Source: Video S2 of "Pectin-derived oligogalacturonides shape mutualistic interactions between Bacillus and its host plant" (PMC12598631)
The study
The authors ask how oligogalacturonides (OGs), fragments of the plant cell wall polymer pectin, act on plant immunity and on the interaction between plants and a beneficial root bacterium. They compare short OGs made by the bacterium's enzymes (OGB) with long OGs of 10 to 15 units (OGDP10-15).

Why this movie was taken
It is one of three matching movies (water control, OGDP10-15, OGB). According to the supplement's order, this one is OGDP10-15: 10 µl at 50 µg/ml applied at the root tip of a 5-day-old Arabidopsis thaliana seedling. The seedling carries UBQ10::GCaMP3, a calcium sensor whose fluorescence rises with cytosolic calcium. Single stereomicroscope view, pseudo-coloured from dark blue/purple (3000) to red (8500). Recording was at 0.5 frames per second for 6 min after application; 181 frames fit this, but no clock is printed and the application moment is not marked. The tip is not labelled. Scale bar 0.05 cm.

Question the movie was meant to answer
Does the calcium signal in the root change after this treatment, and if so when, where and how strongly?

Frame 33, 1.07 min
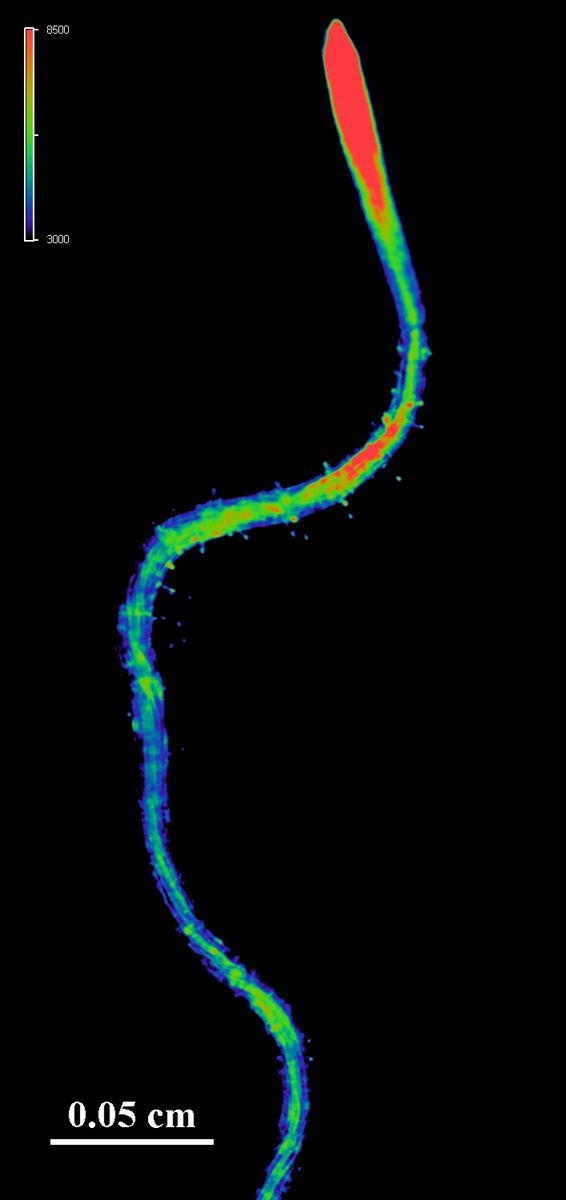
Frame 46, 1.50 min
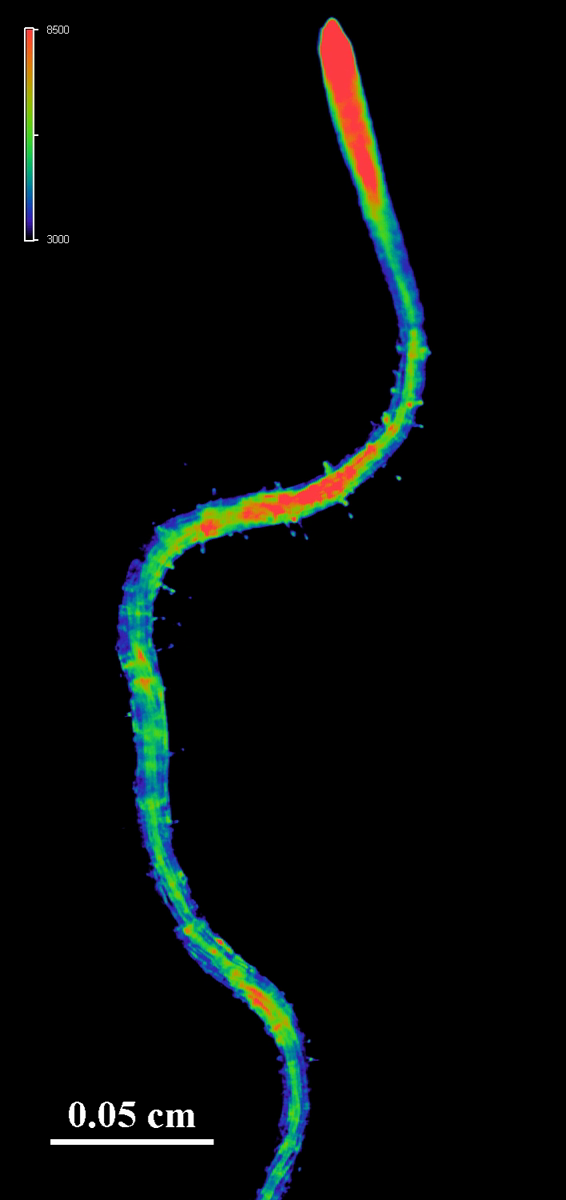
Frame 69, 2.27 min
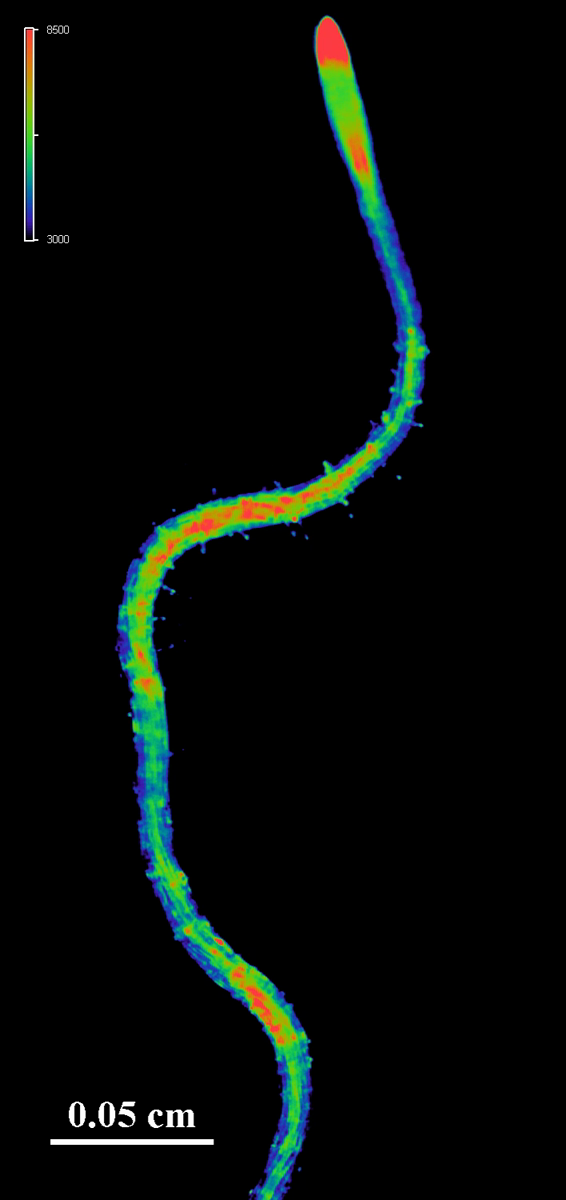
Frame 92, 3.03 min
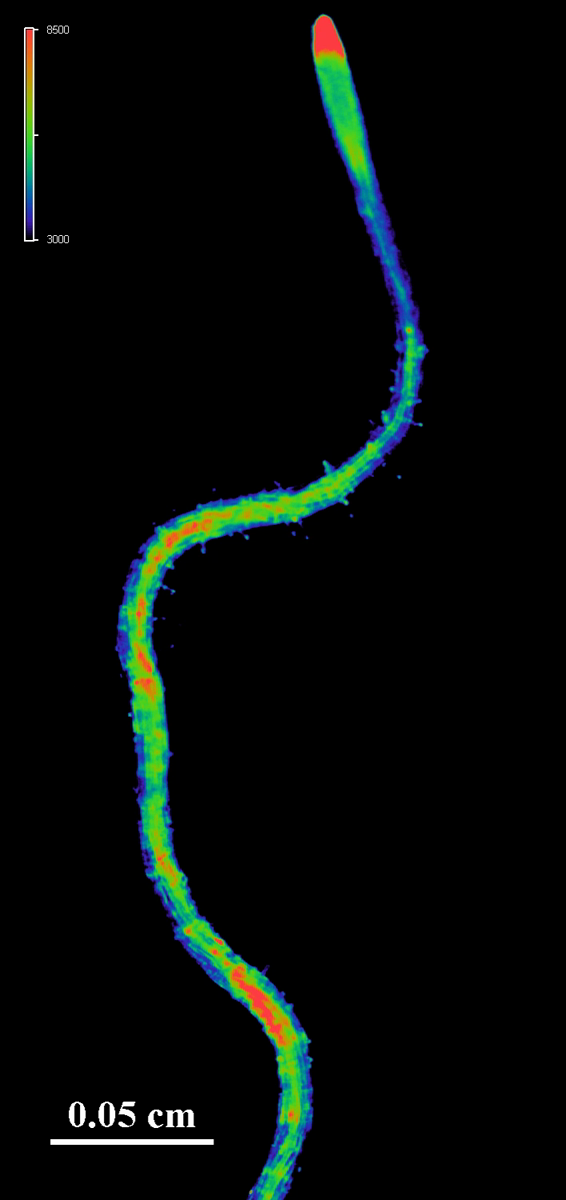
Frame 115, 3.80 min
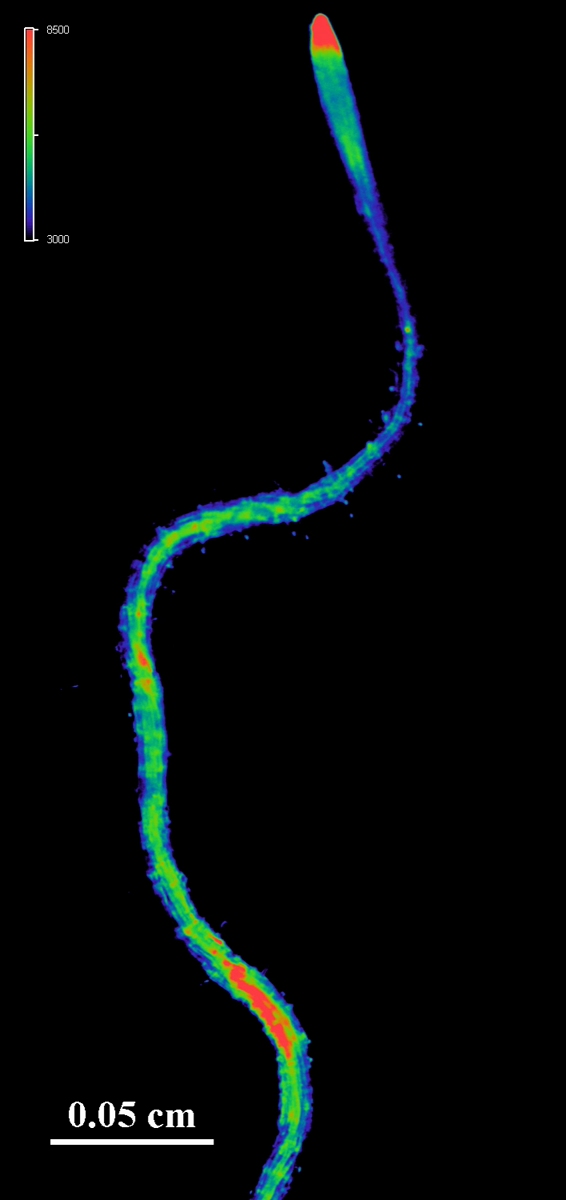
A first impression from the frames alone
A distant patch starts before the tissue tipward of it peaks, spreads both ways and outlasts the rest. The patch is brightening by 1.07-1.20 min, while the stretch between it and the first bend is still modest. It lengthens at both ends to about 0.45 mm and remains high at 6 min. Spread in both directions from a distant site does not fit a simple tip-to-shoot relay. It suggests a secondary initiation site primed by a fast signal, or a direct stimulus such as liquid creeping along the root or strain at the bend. The water root has no comparable mature-root response according to the notes, but each treatment has only one seedling.

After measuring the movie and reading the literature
A distant root spot lights up early
In one root treated at its tip with pectin fragments, a tiny spot 3.7 mm away began its own calcium rise after about a minute, before the tissue between it and the tip, and spread both ways; whether it was signalled from afar or simply wetted by the drop is untested.

What cannot be settled comes first: these files hold one root per treatment, no dye, no barrier and no frames before application, so the cause of the distant patch is untested.

What is seen is clear. In the OGDP10-15 root the tip and elongation zone respond within seconds. A weak front then crosses the mature root, reaching 1.5 mm at about 0.7 min and 3.35 mm at 1.33 min. The order then reverses: 3.65-3.75 mm starts at 0.97-1.00 min, before the tissue on its tipward side, while tissue beyond 3.8 mm starts later and later. This holds at every threshold and readout tried. The first signal is a spot about 33 x 25 µm, off the root axis, which becomes a strip and then a patch, lengthening at both ends from 0.11 to about 0.6 mm. One part of the first description is wrong: the patch does not simply stay high. Its centre declines while its shootward edge is still rising at 6 min. No matching movement or frame fault was found.

The same rule finds one such site in this root, two in the OGB root and none in the water root: 2 of 2 OG roots, 0 of 1 water roots. The OGB sites are less secure because that root drifts early. In the water root a patch of full or half size would have been detected, but not one of quarter size. This hints at OG dependence without proving it.

A relay plus a second source fits the timings better than a smooth relay or a smooth circular liquid front, which makes the patch 18-24 s late. Against my reading, a front with an arbitrary arrival law and a centre outside the frame orders the times well, so geometry does not exclude liquid. A 10 µl drop may spread 2-3 mm, and the patch is about 3 mm from the tip in a straight line. Direct wetting of responsive mature cells is therefore my leading explanation. Remote triggering remains possible, but no visible calcium rise crosses the gap first. Bend strain is less likely, since a sharper bend starts no site.

The source paper measures one region at 0.26 cm and reports its amplitude and time course only; separate bright patches in its OGB crops are not discussed. For extracellular ATP, a later, partly independent rise at 2.5 mm is already published, with an air-gap test. What is left as new is an OG-treated root with a point-like second origin and extension both ways, counted once.

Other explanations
1. Tip-to-shoot relay alone: about 5%. Against: reversal at every threshold.
2. Liquid or solute front. Smooth form: patch 18-24 s too late. FOR liquid: if any monotone arrival law is allowed, a centre outside the right frame edge orders the times at rms 0.044 min, better than any monotone relay (0.068). Against that version: the centre is not at the tip, and the first spot is on the root's far, left side. Irregular wicking cannot be excluded; the display hides everything below 3000, so liquid is invisible.
3. Wetting or touch without OG: 0 of 1 water roots shows it, though a quarter-size event would have been missed there. Solvent drops alone can raise root calcium (PMC7503278).
4. Bend strain: about 8%. The patch lies at the entry to a bend (peak at 3.8 mm); a sharper bend at 2.1-2.2 mm starts no site, and no movement is seen.
5. Lateral root primordium: about 7%. A round bright body is present at baseline just tipward, but the first spot is shootward of it. Cell type unresolved.
6. Spontaneous activity: about 5%; the 2 min pre-recording is not in the file, so it is untested.
7. Focus, drift, bleaching, splice: below 3%.
8. 'Primed by a fast signal': not shown; no rise above 300 units at 3.0-3.5 mm precedes the patch.

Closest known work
Nearest: PMC10286661 (opened), Matthus 2022. Extracellular ATP, GCaMP3 Arabidopsis roots: the first millimetre responds first; the mature zone (2.5 mm ROI) rises after about 50 s and is 'not fully autonomous', yet sub-apical tissue can respond directly; 3 µl at the apex with an agar air gap still gives a small later rise at 2.5 mm. Same: a partly independent older site with a roughly 1 min delay. Left as new: OG rather than ATP, a point-like origin, reversed onset order and extension both ways (not in the passages read; it uses two or three ROIs).
PMC6943698 (opened in passages), Matthus 2020: apical and sub-apical signatures may be independent, yet an apical rise can drive a sub-apical one.
PMC7503278 (opened in passages), Krogman 2020: solvent drop alone raises root calcium.
PMC12187931 (opened in passages): waves from one ablated root cell can run both ways; there the site is wounded.
PMC13614382 (abstract only): wound signals reach neighbouring lateral roots within milliseconds.
PMC12562324 (opened in passages): protoplast calcium, not relevant.
No OG paper mapping onset along the root was found among the search results.

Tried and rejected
Jolt or bend movement at frame 31 (none). Duplicate frames (none). Threshold artefact. First automatic two-source fit did not converge; replaced by a grid search. Smooth circular front rejected on fit; arbitrary monotone front not excluded and in fact fits well. Fixed-plateau description rejected. OGB onsets before 0.3 min distrusted because of drift and re-tested with a later baseline. Water negative checked by adding the patch at full, half and quarter size; quarter size was not detected.

